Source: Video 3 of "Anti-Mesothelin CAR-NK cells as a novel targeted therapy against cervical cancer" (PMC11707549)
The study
The authors equip human natural killer cells (the NK-92 line and primary cells) with a chimeric antigen receptor (CAR) against the surface protein Mesothelin, and test them on cervical cancer cell lines in flat culture and in spheroids.

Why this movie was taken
It appears to be a flat co-culture of adherent SiHa cervical cancer cells (red) with suspension NK-92 effector cells, probably at 1:1. Red is either mCherry or a red cell-tracker dye; the paper used the dye on SiHa cells with Mesothelin knocked out. Green would be eGFP, carried by CAR and truncated-control NK-92 cells but not by unmodified ones. Which effector and which target version are shown is not stated. Single panel, phase contrast with fluorescence overlay, apparently from an Incucyte. Printed clock 0 to 48 h, about 2 h per frame; scale bar 400 µm, field 1.75 x 1.29 mm.

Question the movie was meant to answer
What happens to the cancer cells and the effector cells during two days of co-culture?

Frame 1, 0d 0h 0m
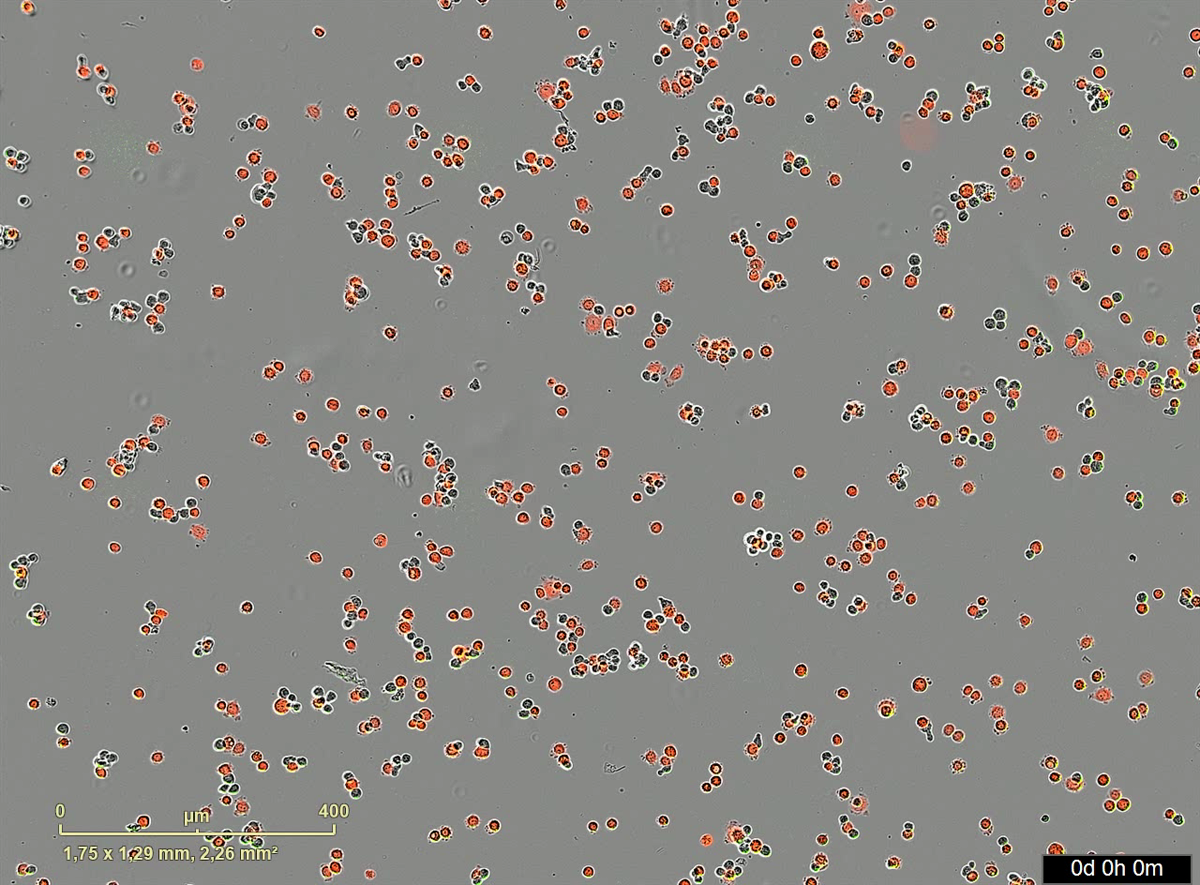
Two cell types share this dish: SiHa cervical carcinoma cells, which carry the tumour label and need to attach and spread to grow, and NK-92 lymphocytes, which live in suspension and kill by contact. An NK cell that engages a target builds an immune synapse, polarises its granules and releases perforin and granzymes. In other work this kills targets within minutes to hours. NK-92 cells weigh activating against inhibitory signals, and a Mesothelin CAR would add a strong, antigen-driven activating input. The experiment asks whether the tumour cells can establish themselves under this attack, and whether the effectors persist.

At time zero the tumour cells have only just settled. Most labelled cells are still round and separate, while a few have flattened, with spiky margins that are probably early protrusions gripping the substrate. Unlabelled round cells, presumably NK-92, already touch many of them in pairs and small clumps. These contacts may be early conjugates, or simply cells that landed together or NK-92 cells clumping with each other, as they do in culture. The eGFP signal is faint and patchy, so it does not yet establish that the effectors carry a CAR or control construct. Widespread tumour-cell death is not evident, so this serves as the baseline.

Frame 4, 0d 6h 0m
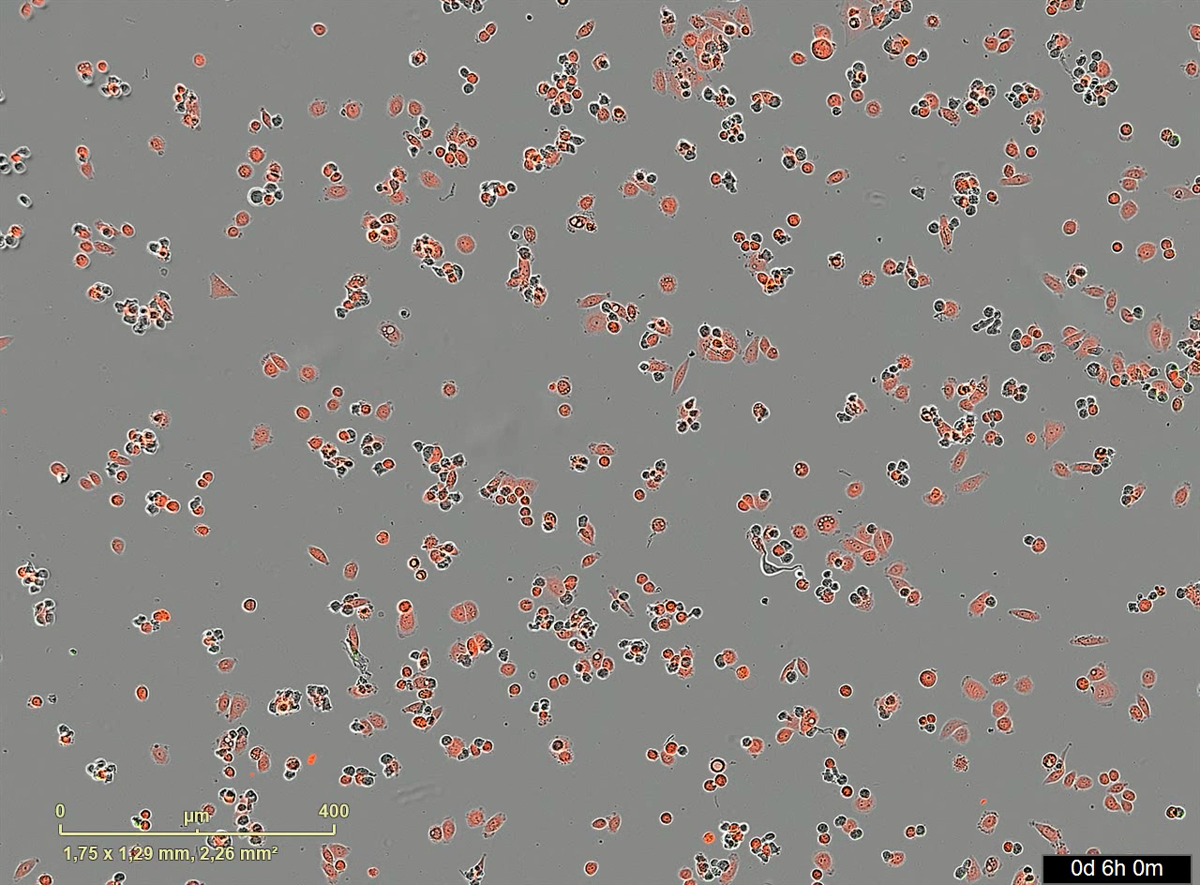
The tumour cells are winning the first few hours: they are attaching and spreading despite the lymphocytes beside them. Few had flattened by 2 h, but by 4 h many had become spindle-shaped or polygonal, and some neighbours now share straight borders in small islands. Integrin adhesions and actin-driven protrusion probably power this. The tumour label looks paler in flattened cells, as expected when the same label spreads through a thinner cell, so paling alone is not killing.

The unlabelled cells, presumably NK-92, gather into more clusters around labelled cells, and some look irregular rather than round, suggesting active crawling and probing. One cluster extends a long, winding process between 4 and 6 h, of uncertain origin. Many clustered tumour cells remain round, as do some isolated ones, so contact cannot be blamed for delayed spreading. A few contain bright vacuoles, perhaps stress, but mass lysis is absent. The weak eGFP signal has largely faded, leaving the effector's identity unresolved.

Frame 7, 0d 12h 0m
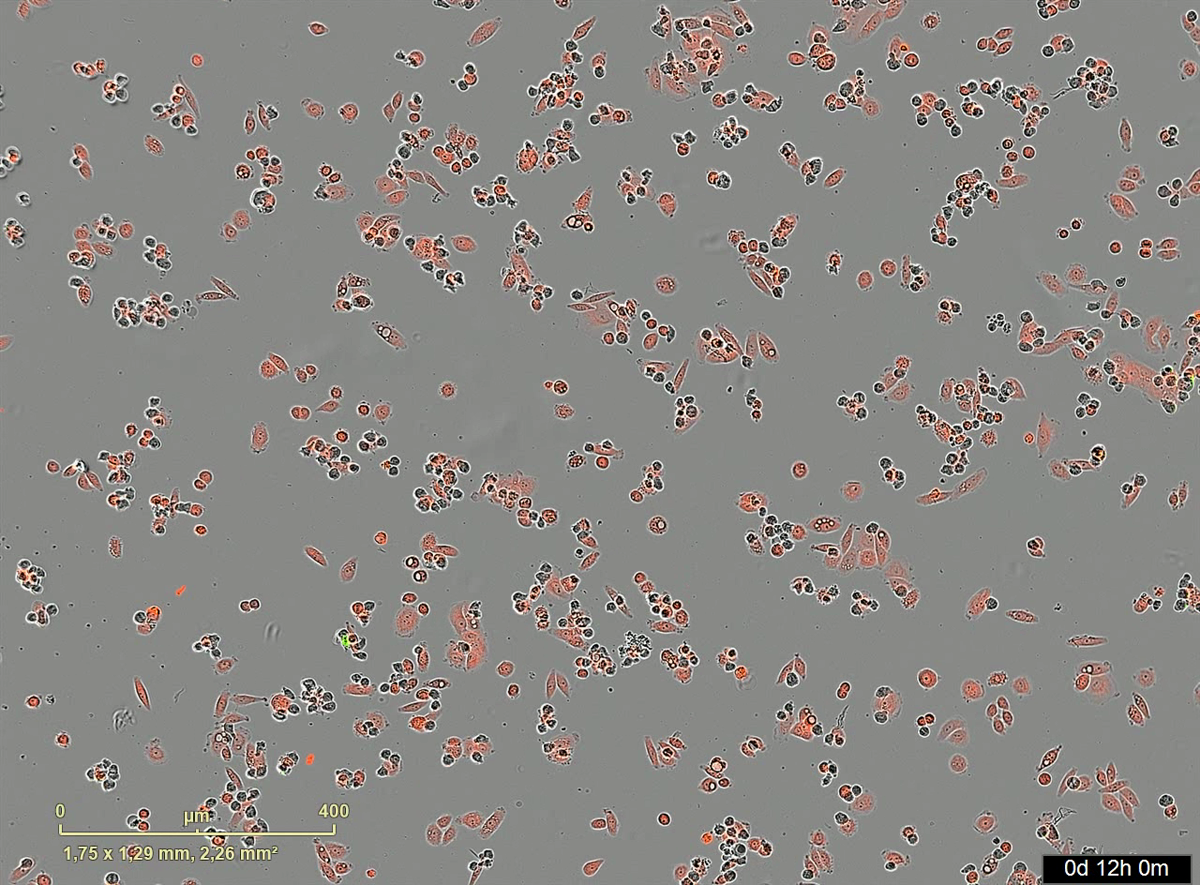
The tumour cells continue to establish themselves, and contact with lymphocytes is not turning into widespread killing. More have become spindle-shaped or polygonal. Near one edge, a compact group crowded by unlabelled cells opens into a broad, flat island between 10 and 12 h, so the tumour cells can still adhere and spread under contact. Nearby, one flattened cell is replaced by two small, round, brightly labelled cells, probably daughters of a division. The cell with several bright vacuoles persists throughout, so vacuoles do not mean imminent death.

The presumed NK-92 cells regroup around their targets, so they remain motile, but stable contact does not prove granule release. One unlabelled clump breaks into small beads by 10 to 12 h, resembling apoptosis and hinting at effector loss. The winding process is gone by 8 h. The strongest eGFP-channel signal comes from a ribbed, frayed strand about 70 µm long that has lain among the cells since 0 h and is folded up as neighbouring cells move. It is probably an autofluorescent fibre, not a lymphocyte. Nearly all lymphocytes show no eGFP, as unmodified NK-92 cells would, although weak expression is possible.

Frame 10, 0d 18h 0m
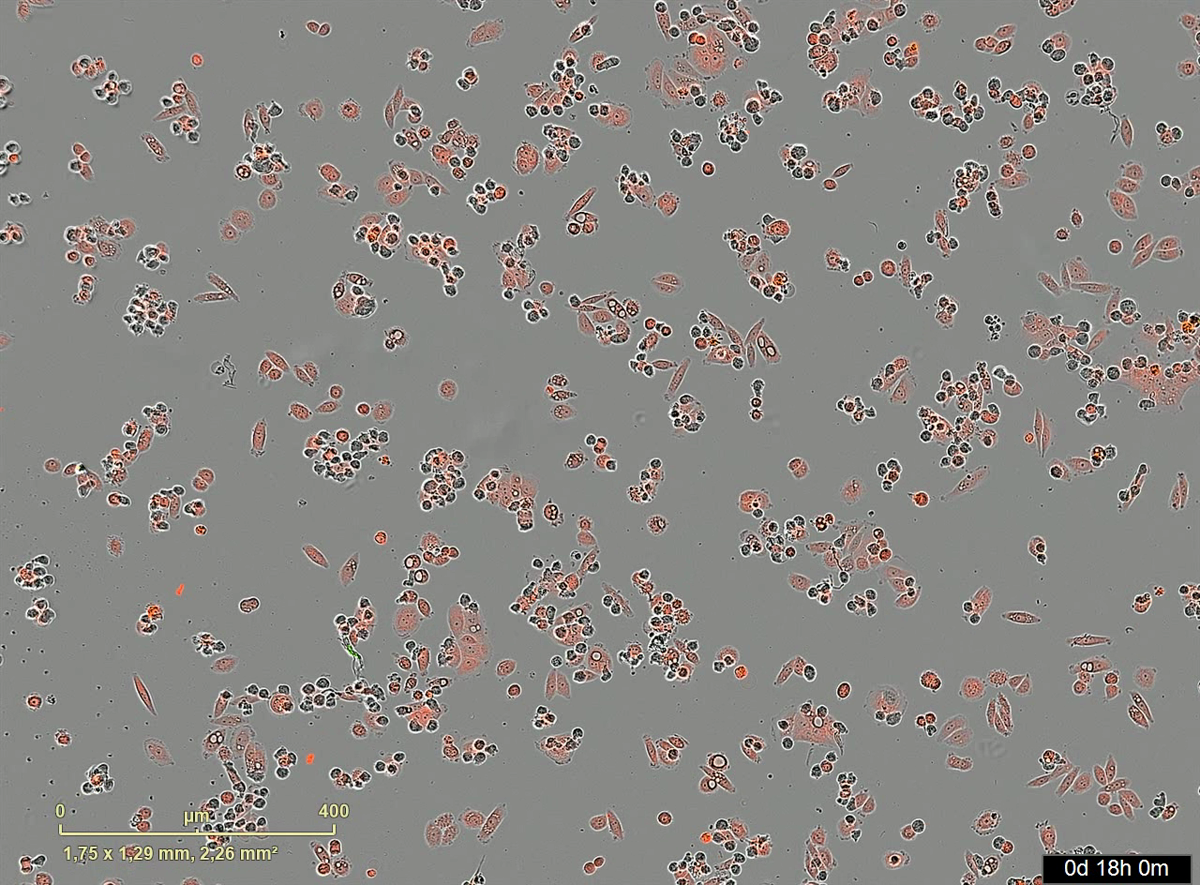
The tumour cells now hold their ground and have begun to multiply, while the lymphocytes stay engaged without clearing them. The island at one edge spreads its free margin into a broad, thin sheet by 16 to 18 h, even with unlabelled round cells lined along it, so its adhesion and actin protrusion still work under contact. Nearby, a single spindle cell gives way to small, compact cells at 16 h and two parallel spindles at 18 h, most likely a division followed by respreading.

Loss is sporadic. One cell of an elongated pair rounds up and brightens by 18 h while its partner stays flat. That could be mitotic rounding or early death, and no attached lymphocyte is obvious.

The presumed NK-92 cells tighten into rosettes, some around labelled cells, consistent with continued motility and mutual adhesion. The eGFP-bright strand unfolds again by 14 h, frayed and ribbed as it was at 0 h, while cells cling to it. Something that folds and unfolds passively, without cell body or division, is better explained as an autofluorescent fibre, so it says nothing about eGFP in the effectors, which remain unlabelled.

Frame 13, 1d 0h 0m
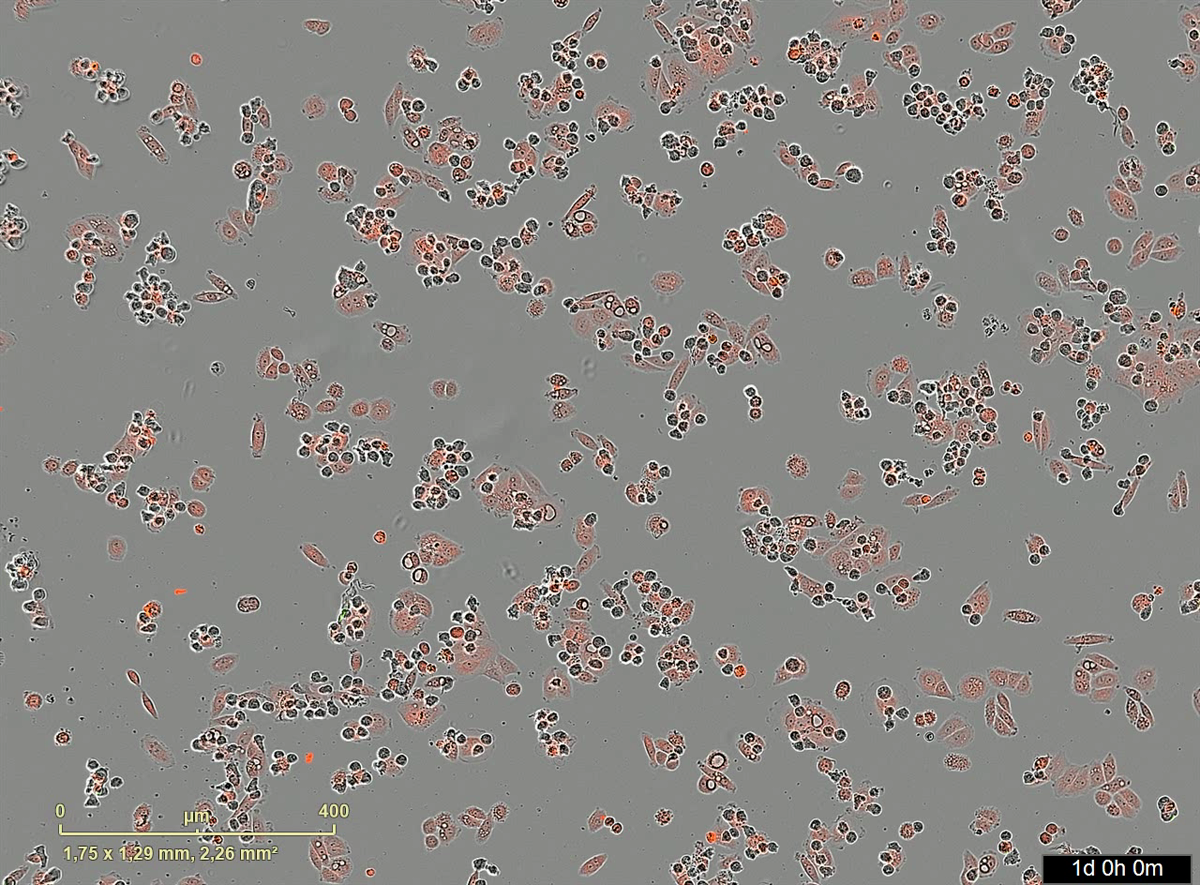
The tumour cells keep dividing and enlarging their islands, so they are at least partly escaping the attack. An isolated flat cell is still single at 20 h, becomes two compact cells by 22 h and a flattened pair with a clear border by 24 h. A lone spindle near the opposite edge rounds into two compact cells and then gives two spindles joined end to end on the same schedule. Both follow the usual order of rounding, cleavage and re-adhesion, away from obvious lymphocyte contact. The cell of the elongated pair that rounded at 18 h is probably the one lying flat again there by 22 to 24 h, with a bright deposit of label, so that rounding was not lethal. Where presumed NK-92 cells crowd a central island, its members still broaden and share borders, so contact alone is not stopping spreading.

At that island's rim, one cell's vacuole swells into a large clear compartment by 24 h. Fluid accumulation or impaired endolysosomal trafficking could explain it, but the cell stays intact. The presumed NK-92 cells keep rearranging their rosettes without visible mass killing.

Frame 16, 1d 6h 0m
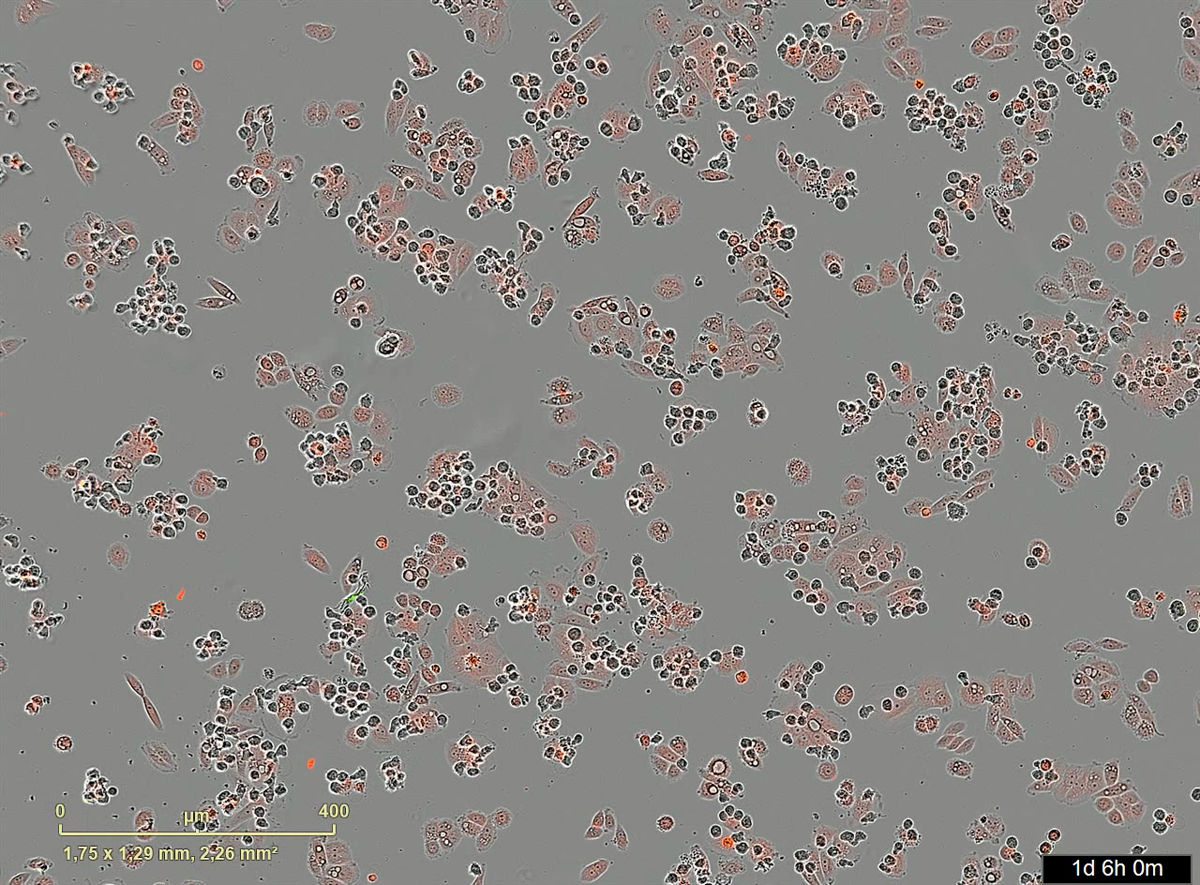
The tumour cells still hold their islands and go on dividing, and the presumed NK-92 cells concentrate around them without clearing them. Beside the central island, a lymphocyte cluster closes the gap and abuts the tumour cells by 28 to 30 h, consistent with motility and mutual adhesion, yet the island stays flat and cohesive. The large clear compartment at its rim shrinks from 28 h, so that cell is coping with its fluid load rather than heading for rupture. Near one edge a flat cell rounds up at 26 h and is a pair of flat sisters by 28 h.

An apparent injury is an encounter instead. A large, unlabelled, phase-bright cell, about twice a lymphocyte's width, sits on one flat tumour cell until 28 h; at 30 h a compact, bright-edged body lies over the isolated vacuolated cell next to it, whose spread margin still shows. The large cell probably crawled across. It could be a giant NK-92 cell or a rounded tumour cell that has lost label.

Not every division holds: the border between the isolated pair born at 22 h fades from 26 h, and from 28 h one broad cell carries two clusters of dark nucleoli. Late failure of cytokinesis, leaving a binucleate cell, is likely.

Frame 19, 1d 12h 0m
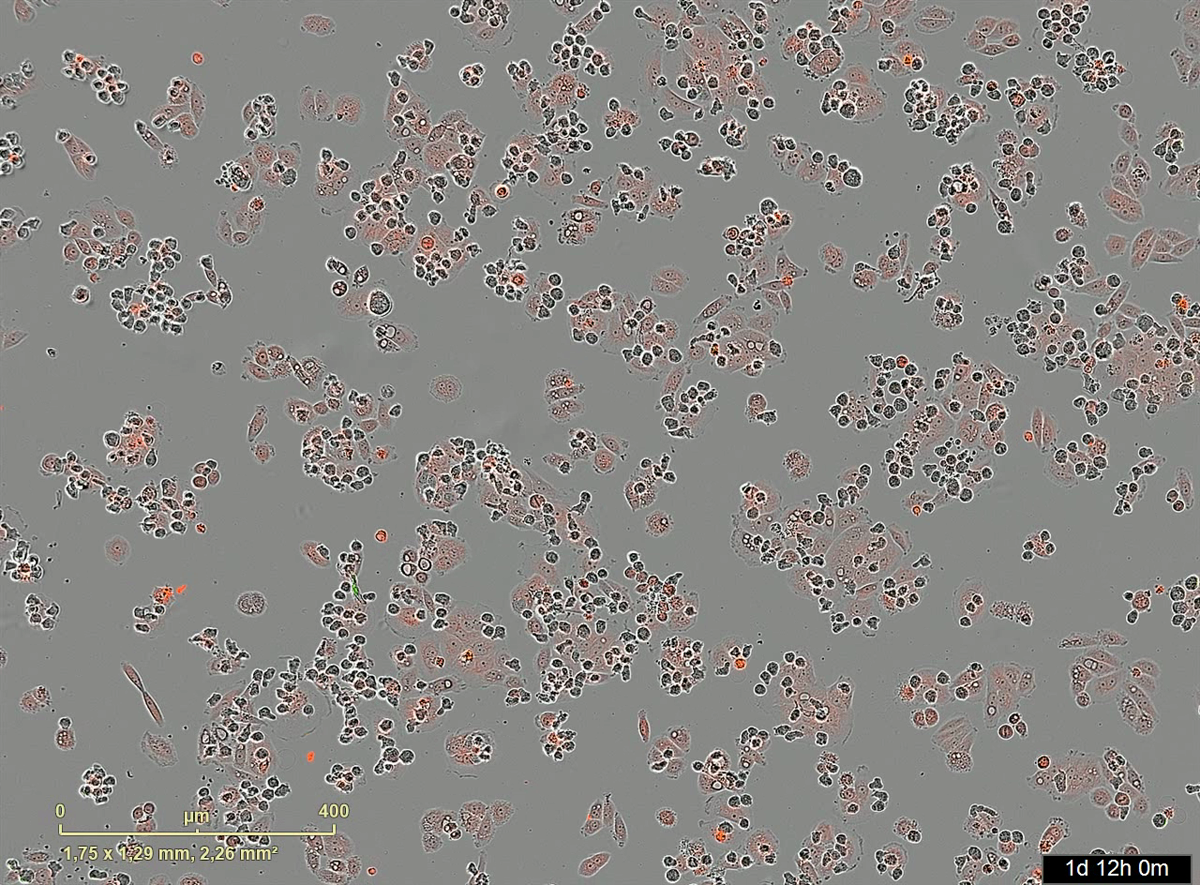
The presumed NK-92 cells are pressing harder on the tumour islands, but this still does not amount to clearance. They spread along the elongated central island, covering much of it by 34 to 36 h, and local clusters enlarge elsewhere. Crawling and mutual adhesion explain the gathering. Dark, round, unlabelled cells also rise in number by roughly a fifth to a third between 30 and 36 h, so proliferation probably contributes, though no single lymphocyte division can be followed securely. Crowding now hides some tumour cells, so reduced visible label there cannot be scored as death.

The large unlabelled cell has left the vacuolated tumour cell, which is intact and spread at 32 to 36 h, so their contact was not lethal. Tumour adhesion survives elsewhere: near one edge, compact cells flatten into a polygonal group with shared borders, and the broad cells of a neighbouring island stay spread. At that island's rim, one cell broadens by 34 h as lymphocytes shift off it, then looks compact around bright, irregular material by 36 h. Contact-dependent injury is possible, but retraction or overlying cells could look similar. Many vacuolated cells persist, again arguing against imminent rupture.

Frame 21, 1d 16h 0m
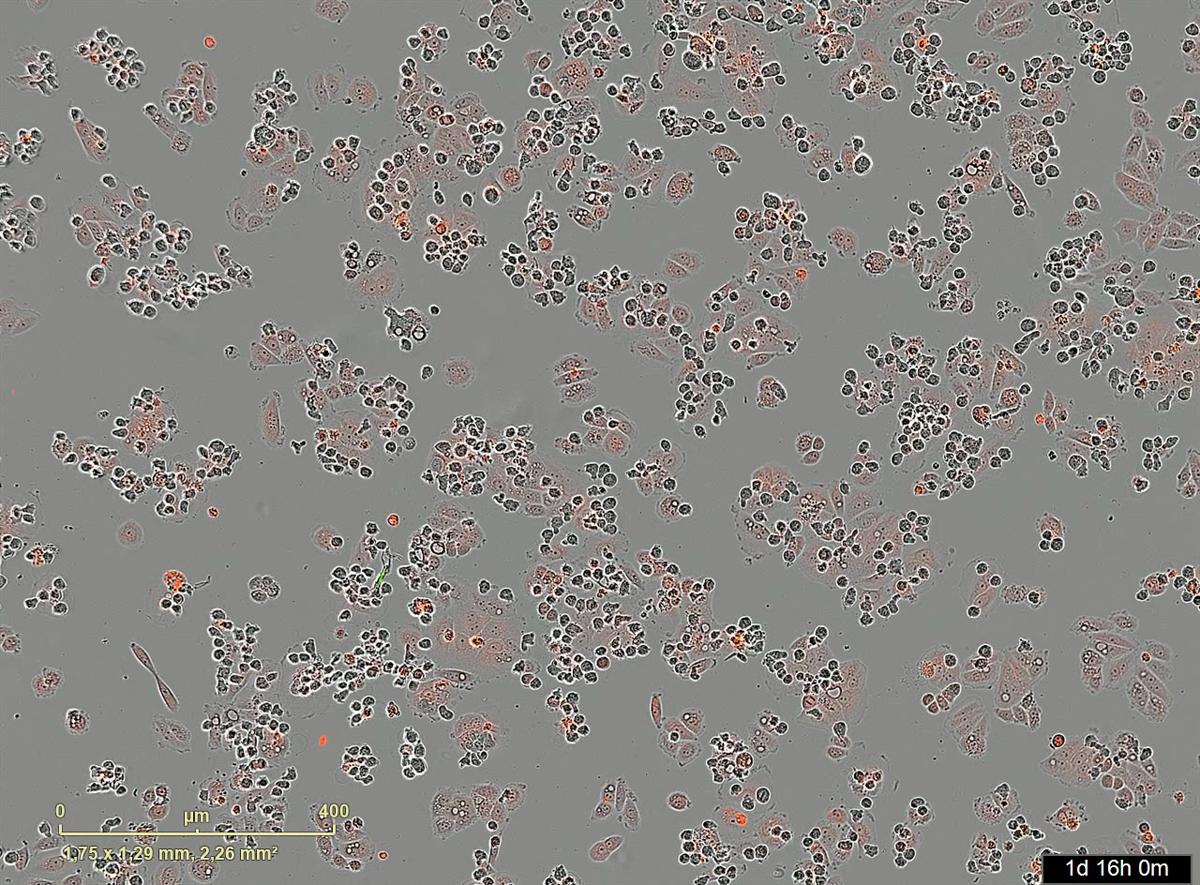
The tumour cells largely survive the crowding seen at 36 h. As the presumed NK-92 cells shift off the elongated central island toward one end, its tumour cells reappear flat, labelled and cohesive by 38 to 40 h, so much of the hidden label there was covered rather than lost. The lymphocytes are evidently not held in fixed synapses: they crawl and regroup, which could mean brief, failed or inhibited engagement.

Division continues despite the crowd. Beyond the rim of a neighbouring island, one of two adjoining cells is a bright sphere at 38 h with two parallel dark bands, like separating chromosomes, and three cells lie there at 40 h. The isolated vacuolated cell above the central island, spread at 36 h, has given way to a rounded, vacuole-bearing body and a slim flat one by 38 h, probably also a division. At 40 h the large unlabelled cell leaves the tumour cell above and spreads as a ragged sheet over them; their vacuoles show beside and through it, so this is overlap and not loss.

Below the island, small bright beads gather among lymphocytes at 38 h and disperse by 40 h, perhaps apoptotic fragments of either cell type.

